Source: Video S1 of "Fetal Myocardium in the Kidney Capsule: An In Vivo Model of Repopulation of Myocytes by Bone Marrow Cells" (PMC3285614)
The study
The authors insert a whole fetal heart (E12–E16) under the kidney capsule of an adult C57Bl/6J mouse of the same strain. Seven days later recipients are lethally irradiated and given bone marrow from GFP-expressing donors. Grafts and the recipients' own hearts are later examined histologically for marrow-derived cells.

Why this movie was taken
It documents the condition of a graft in a living recipient, 10 months after transplantation. It is an ordinary colour view of exposed tissue in a single panel; the colours are natural, with no fluorescent marker shown. The frames carry no labels, arrows, clock or scale bar, so which part of the tissue is the graft is not marked. Frame interval, magnification and real duration are not stated. The paper does not say whether this particular animal had received irradiation and marrow. The framing differs between the first and last frames.

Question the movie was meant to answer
What is the state of the grafted fetal heart 10 months after transplantation, and does it show any activity of its own?

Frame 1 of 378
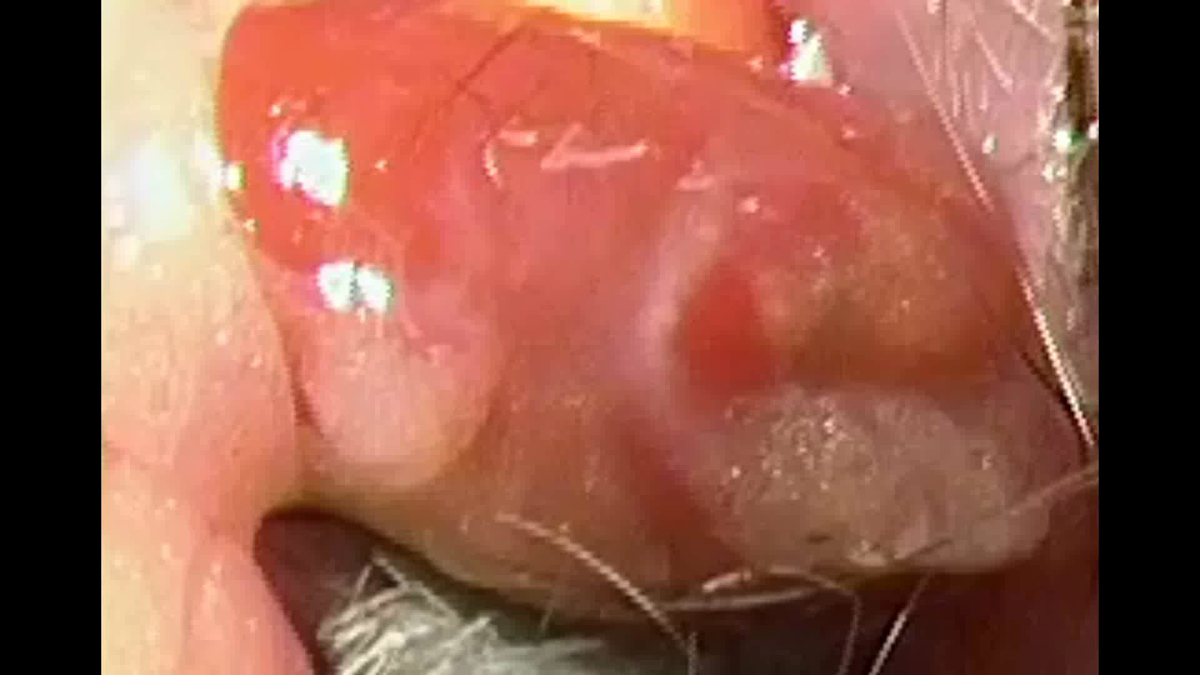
A fetal mouse heart placed under the kidney capsule has no surgical connection to the circulation, so its survival depends on vessels growing in from the richly perfused renal cortex. Host and donor are the same strain, so strong rejection is not expected. Heart muscle needs no nerve to beat: pacemaker cells depolarize spontaneously, gap junctions spread the action potential, and calcium entry triggers contraction. Such a graft probably pumps little or no circulating blood, so it would be largely unloaded muscle. The movie tests whether that machinery still works after 10 months.

The exposed organ looks alive and supplied with blood: its moist surface is pink to red, without obvious blackened, dead tissue. The graft is unmarked. One candidate is the smooth, pale, rounded lobe bulging from one end; another is the complex at the opposite end, where a pale rim borders a deep red, possibly blood-filled pocket, beside yellowish and whitish tissue that could be fat, scar or altered graft.

A single frame cannot show beating. Rhythmic shortening or blanching confined to one region would indicate graft contraction, whereas breathing or the host's arterial pulse should mainly shift or nudge neighbouring tissue together.

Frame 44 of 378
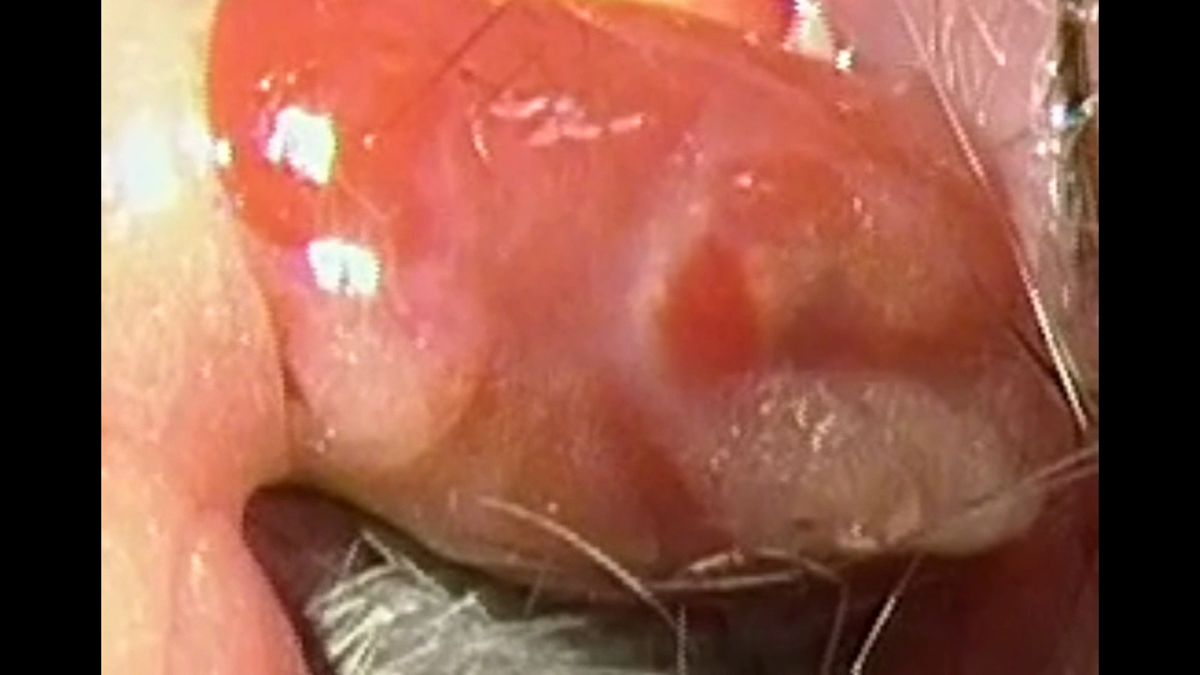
The complex around the blood-coloured pocket makes one brief, local contraction, which is the first good reason to take it as the graft. At frame 24 the pale rim starts to move toward the pocket, by frame 25 it has pressed inward so that the pocket is about one seventh narrower, and by frames 27 to 28 it has sprung back. The yellowish tissue across the pocket shifts slightly the opposite way, so the two sides approach each other. Muscle shortening around a blood-filled space would do this; a tilt or a tug on the whole organ would carry both sides together. Elastic recoil and returning blood probably restore the shape.

Between frames 8 and 15 the red arch and the dark hollow beside the pocket become clearer, but the pocket keeps its width. The picture also sharpens here, so this is not evidence of a beat.

The smooth pale lobe keeps its outline and only shifts with the rest of the organ and nearby hairs, as breathing, handling or the camera would cause. It is now the weaker graft candidate. One contraction cannot give a rhythm.

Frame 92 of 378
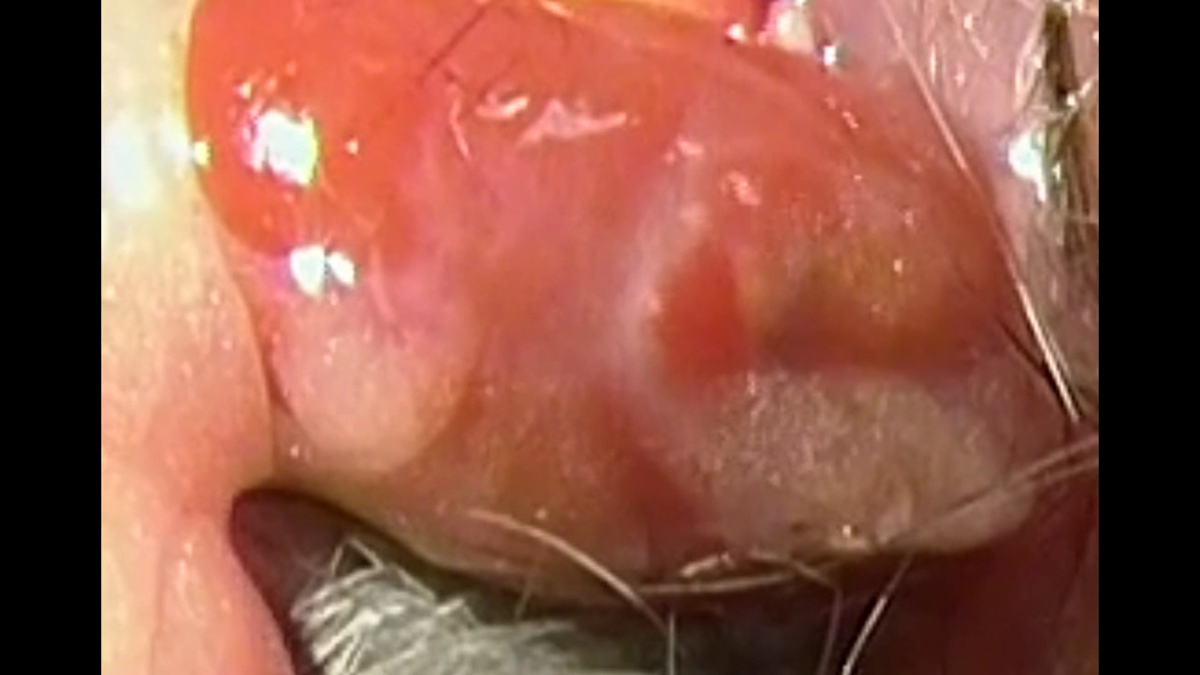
The candidate graft is beating: the rim and pocket make the same quick inward squeeze at frames 47, 69 and 92, the last of these just as the interval ends. With the earlier contraction at frame 25 the spacing is 22, 22 and 23 frames, a regularity expected of a pacemaker and not of random tugging. Each time the rim jumps toward the pocket within about two frames, the pocket narrows by roughly a tenth to a seventh, and the shape returns within two or three frames. The blunt, slanted pocket at frame 92 is therefore the contracted shape, caught at its peak.

The sequence is ordered as well as regular. After the beats at 47 and 69, the yellowish tissue beside the pocket shifts two to three frames later than the rim. A delay in conduction between two pieces of muscle could cause this, or blood and soft tissue being pushed aside and settling back.

The pocket stays deep red and keeps most of its blood at each squeeze, as might be expected of a graft with little outflow. The larger sideways drifts are shared by lobe, skin fold and hairs and are passive.

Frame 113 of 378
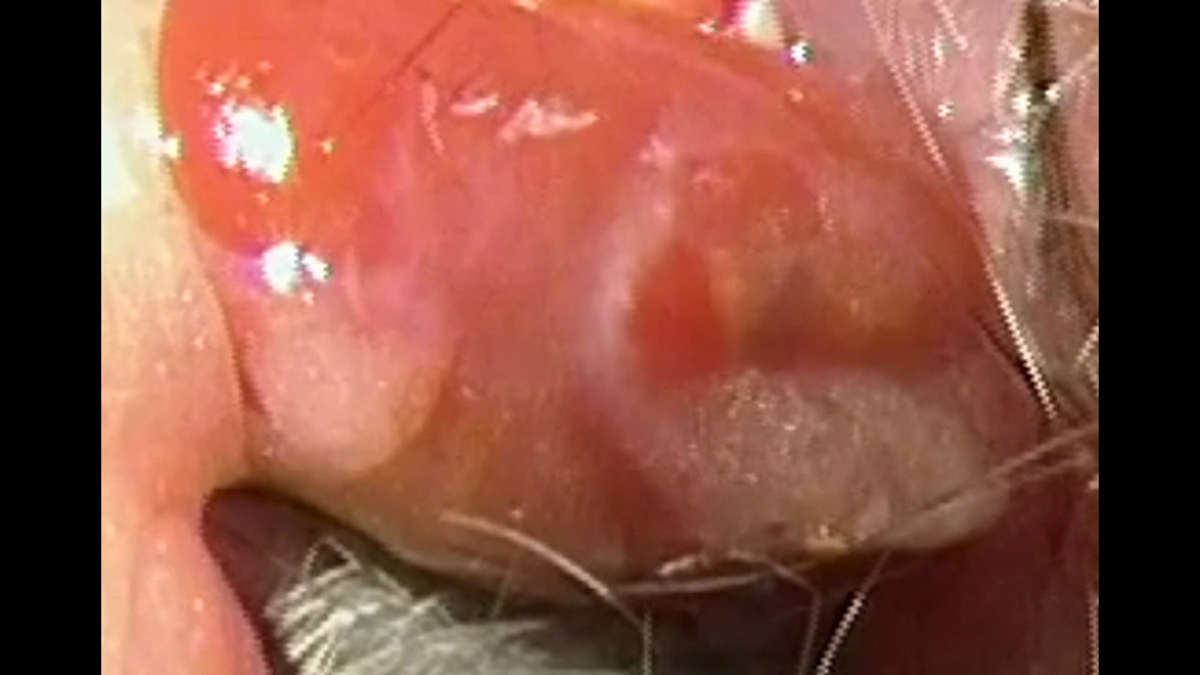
The graft muscle relaxes and then rests for most of this interval. The blunt pocket of frame 92 is pointed again by about frame 95 and stays so, and the red arch over the yellowish tissue becomes better defined as that tissue settles back more slowly than the rim. The long pointed state is the resting, filled shape; the blunt one is the brief contracted shape.

The rest ends on time. At frame 113 the rim begins to move inward again, about 21 frames after the last peak, so the next beat is starting just as the interval closes. A short contraction followed by a much longer rest fits slow spontaneous pacing, in which each action potential triggers one twitch and the pacing cells then take most of the cycle to depolarize again.

The lobe, skin fold and hairs drift sideways together during the rest, while the pocket holds its shape. Movement of the whole organ thus does not by itself produce the squeeze.

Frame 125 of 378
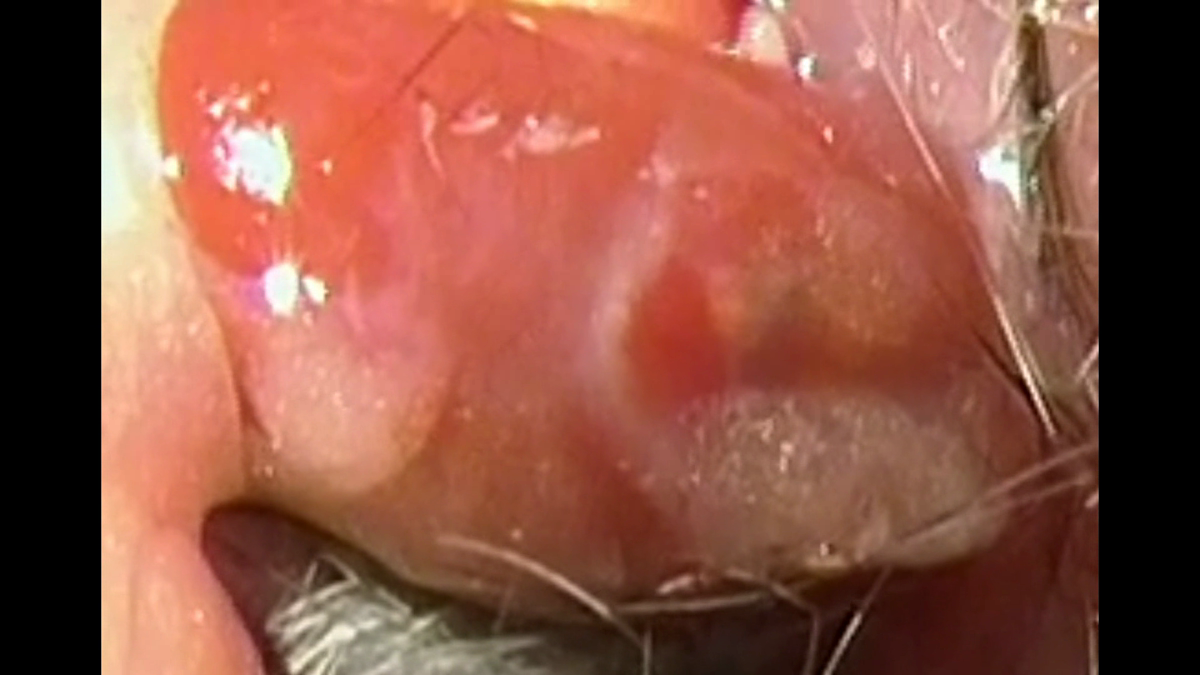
The graft beats once at the start of this interval and then rests. At frame 114 the pale rim is at its innermost and the pocket is about a tenth narrower; this falls 22 frames after the beat at 92, so the rhythm holds. The rim is nearly back by frame 116. Around frames 115 to 118 the red arch is fainter and paler and the yellowish tissue shifts: this is the later part of the same contraction, following the rim by a few frames. By about frames 120 to 125 the arch is distinct again.

The pointed pocket seen for the rest of the interval is therefore relaxed muscle between beats and does not mean that activity has stopped. The pocket stays deep red throughout, so the squeeze moves only part of its blood and the space refills, or reopens elastically, within a few frames.

The downward shift by frame 125 is shared by the pocket, the pale lobe and the hairs. It is passive, from breathing, handling or the camera.

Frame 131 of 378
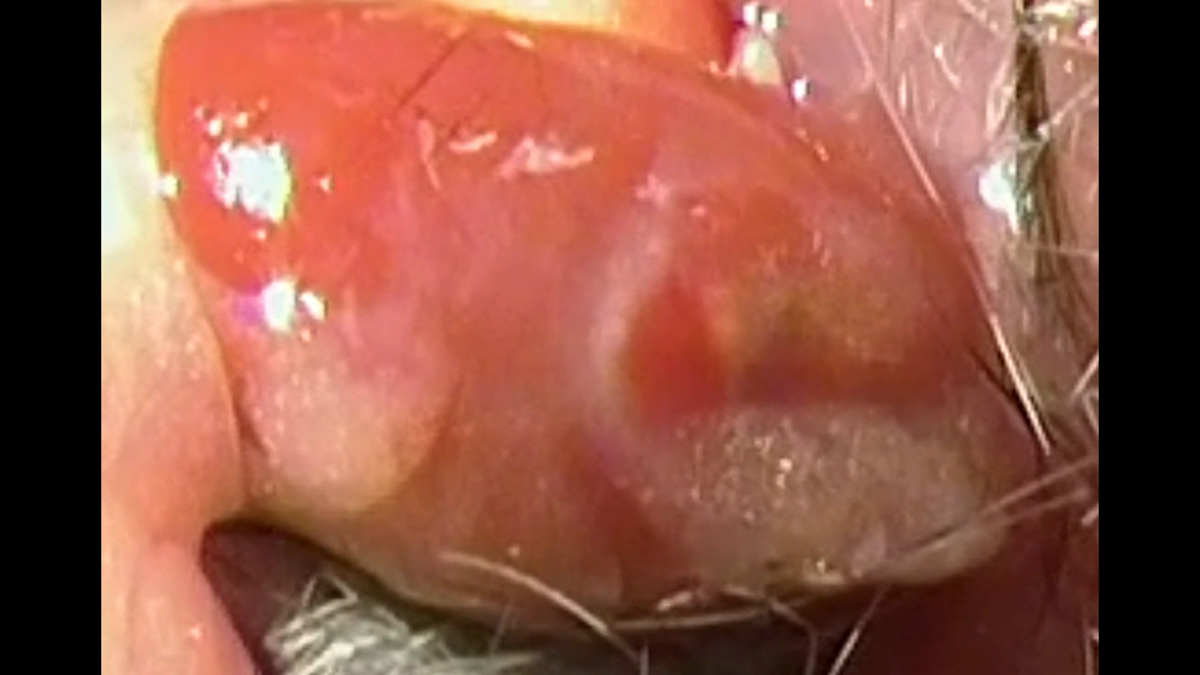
The graft muscle is resting between beats. The pocket keeps its pointed top and width, and the rim stays in its outer, relaxed position through all these frames. With contractions coming every 22 to 23 frames and the last at 114, none is due yet, so this quiet stretch is what the rhythm predicts. During such a rest, pacing cells would be drifting slowly back toward threshold while the working muscle stays relaxed.

The yellowish tissue and its crease vary slightly in tint and sharpness toward frame 131, but the rim makes no matching movement, so I would not read contraction into it.

The organ sinks over the last few frames together with the skin fold and hairs, which is passive. The pocket does not deform while this happens. That separates the two motions: displacement of the whole organ can occur without a squeeze.

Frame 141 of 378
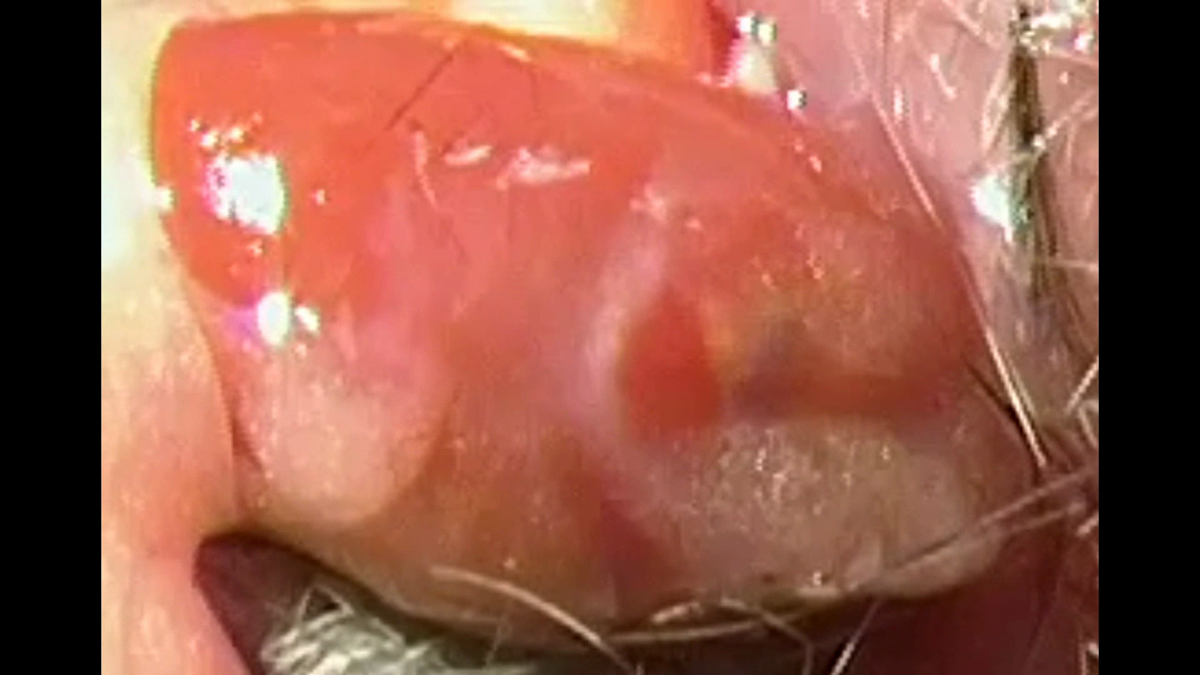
The graft beats again on schedule. At frames 135 to 136 the pale rim presses toward the pocket and the pocket narrows by about a tenth, 22 frames after the beat at 114. A fresh glint appears on the moist skin above the rim as the surface is pulled to a new angle, and by frames 137 to 138 the rim has returned.

The tissue next to the pocket then goes through its slower phase. The red arch turns vague and pale from frame 136, and the hollow under the yellowish tissue changes over the following frames, so that by 141 its inner end looks greyer and the outer crease redder. Thin muscle relaxing, with blood shifting in a shallow space, is a likely reason. A general change in image sharpness and tint also occurs near here, so I put weight on the movement and not on the colour.

The pocket remains full and deep red after the squeeze. The pale lobe keeps its rounded edge and only travels with the organ.

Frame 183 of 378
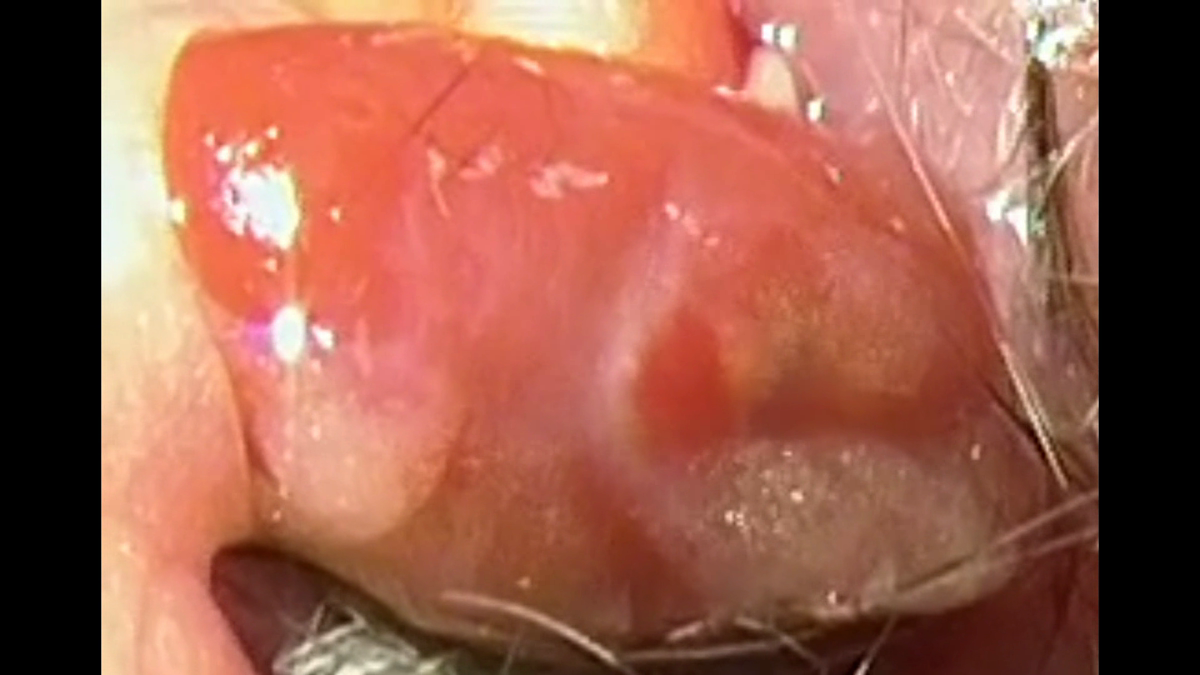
The graft keeps its rhythm, with contractions at frames 158 and 181, 22 and 23 frames after the previous ones. Each is the same quick inward push of the rim, narrowing the pocket by about a sixth at 158 and a seventh at 181. At frame 180 the edge of the pocket moves so fast that it changes within a single frame, while the rest of the organ stays sharp. Only this patch is moving at that speed, as a muscle twitch would.

Frame 183 shows the slower aftermath. The dark, wedge-shaped hollow under the yellowish tissue, present through the rest periods, is reduced to a faint patch two frames after the peak. It is shading again by about frame 188. The rim thus contracts and recoils first, and the yellowish tissue shifts and settles afterwards, either because it is activated later or because it is dragged and released.

The pocket stays deep red. The pale lobe keeps its form, and the late displacement is shared with hairs and skin and is passive.

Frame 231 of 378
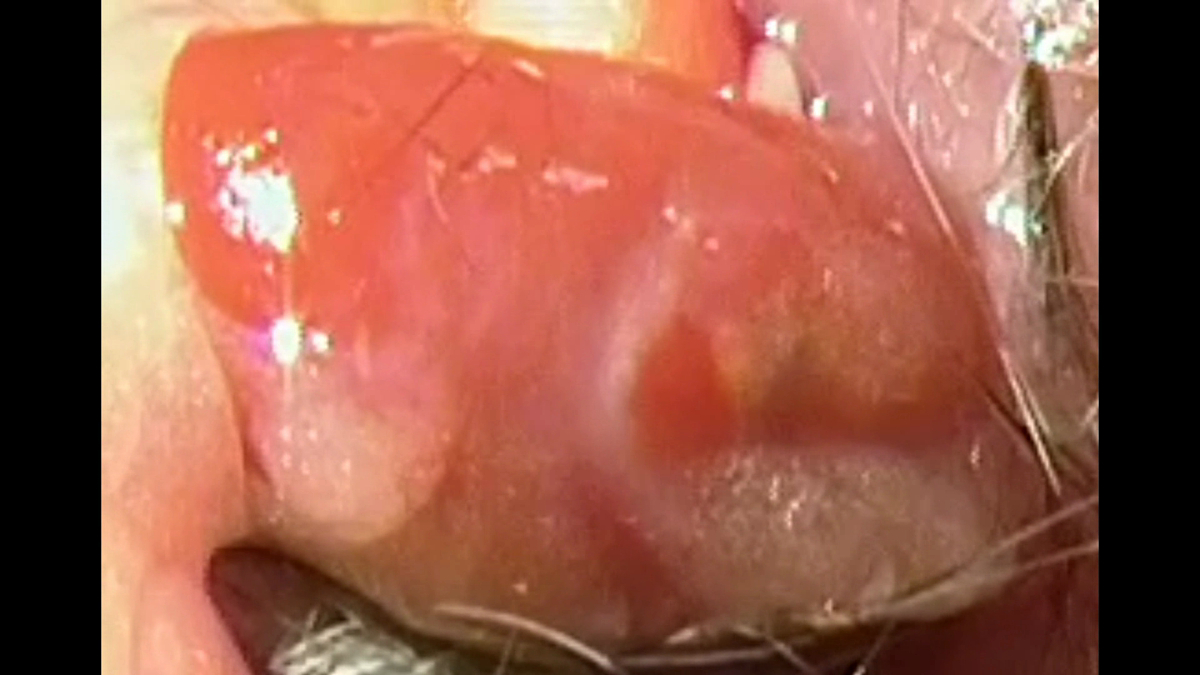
The graft contracts at frames 204 and 227 to 228, again about 23 frames apart, so the hollow's repeated fading and return has a cause: it follows each beat. The wedge-shaped hollow under the yellowish tissue is dark at rest around frames 191 to 199, darkens a little more as the rim presses inward at 204, becomes shallow by 207, and is deep again by 215 to 223. At frame 231, three to four frames after the next beat, it is partly reduced again and the red arch is diffuse.

A repeated order of rim first and yellowish tissue second suggests that the muscle acts as one coupled unit, with either a conduction delay or a mechanical lag across it. Some pacemaking cells and their coupling to working muscle have probably survived.

At each squeeze the pocket narrows by about one sixth and then regains its width while staying deep red, so the muscle works against blood it moves only partly. The pale lobe keeps its form. The skin fold and hairs move at times, but not in step with the beats.

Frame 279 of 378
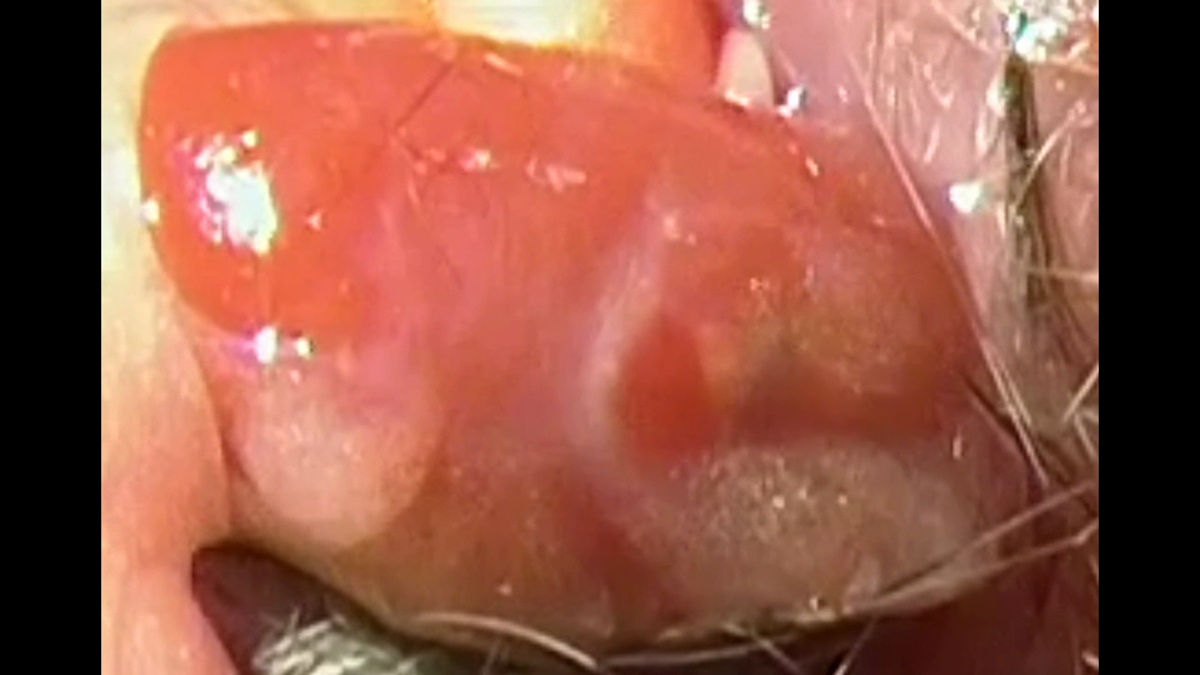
The graft beats at frames 250 and 272, with intervals of about 22 frames, and the squeeze is as strong as before: the rim presses inward and the pocket narrows by about one sixth each time. The changing look of the tissue above follows from this. The red arch over the yellowish tissue is clear and rounder in the rest around frames 255 to 263 and is diffuse from 272 to 279, in the frames just after a contraction. Glints on the moist skin there come and go as the surface is pulled, while those on the large red end of the organ stay nearly fixed.

Contraction is confined to the rim, pocket and yellowish patch. The large red end and the pale lobe do not deform with the beat, so they are probably host tissue or graft without working muscle.

The pocket returns to its pointed, full shape after each squeeze, which fits blood shifting within or beside it with no large loss. The final displacement is shared with the hairs and skin and is passive.

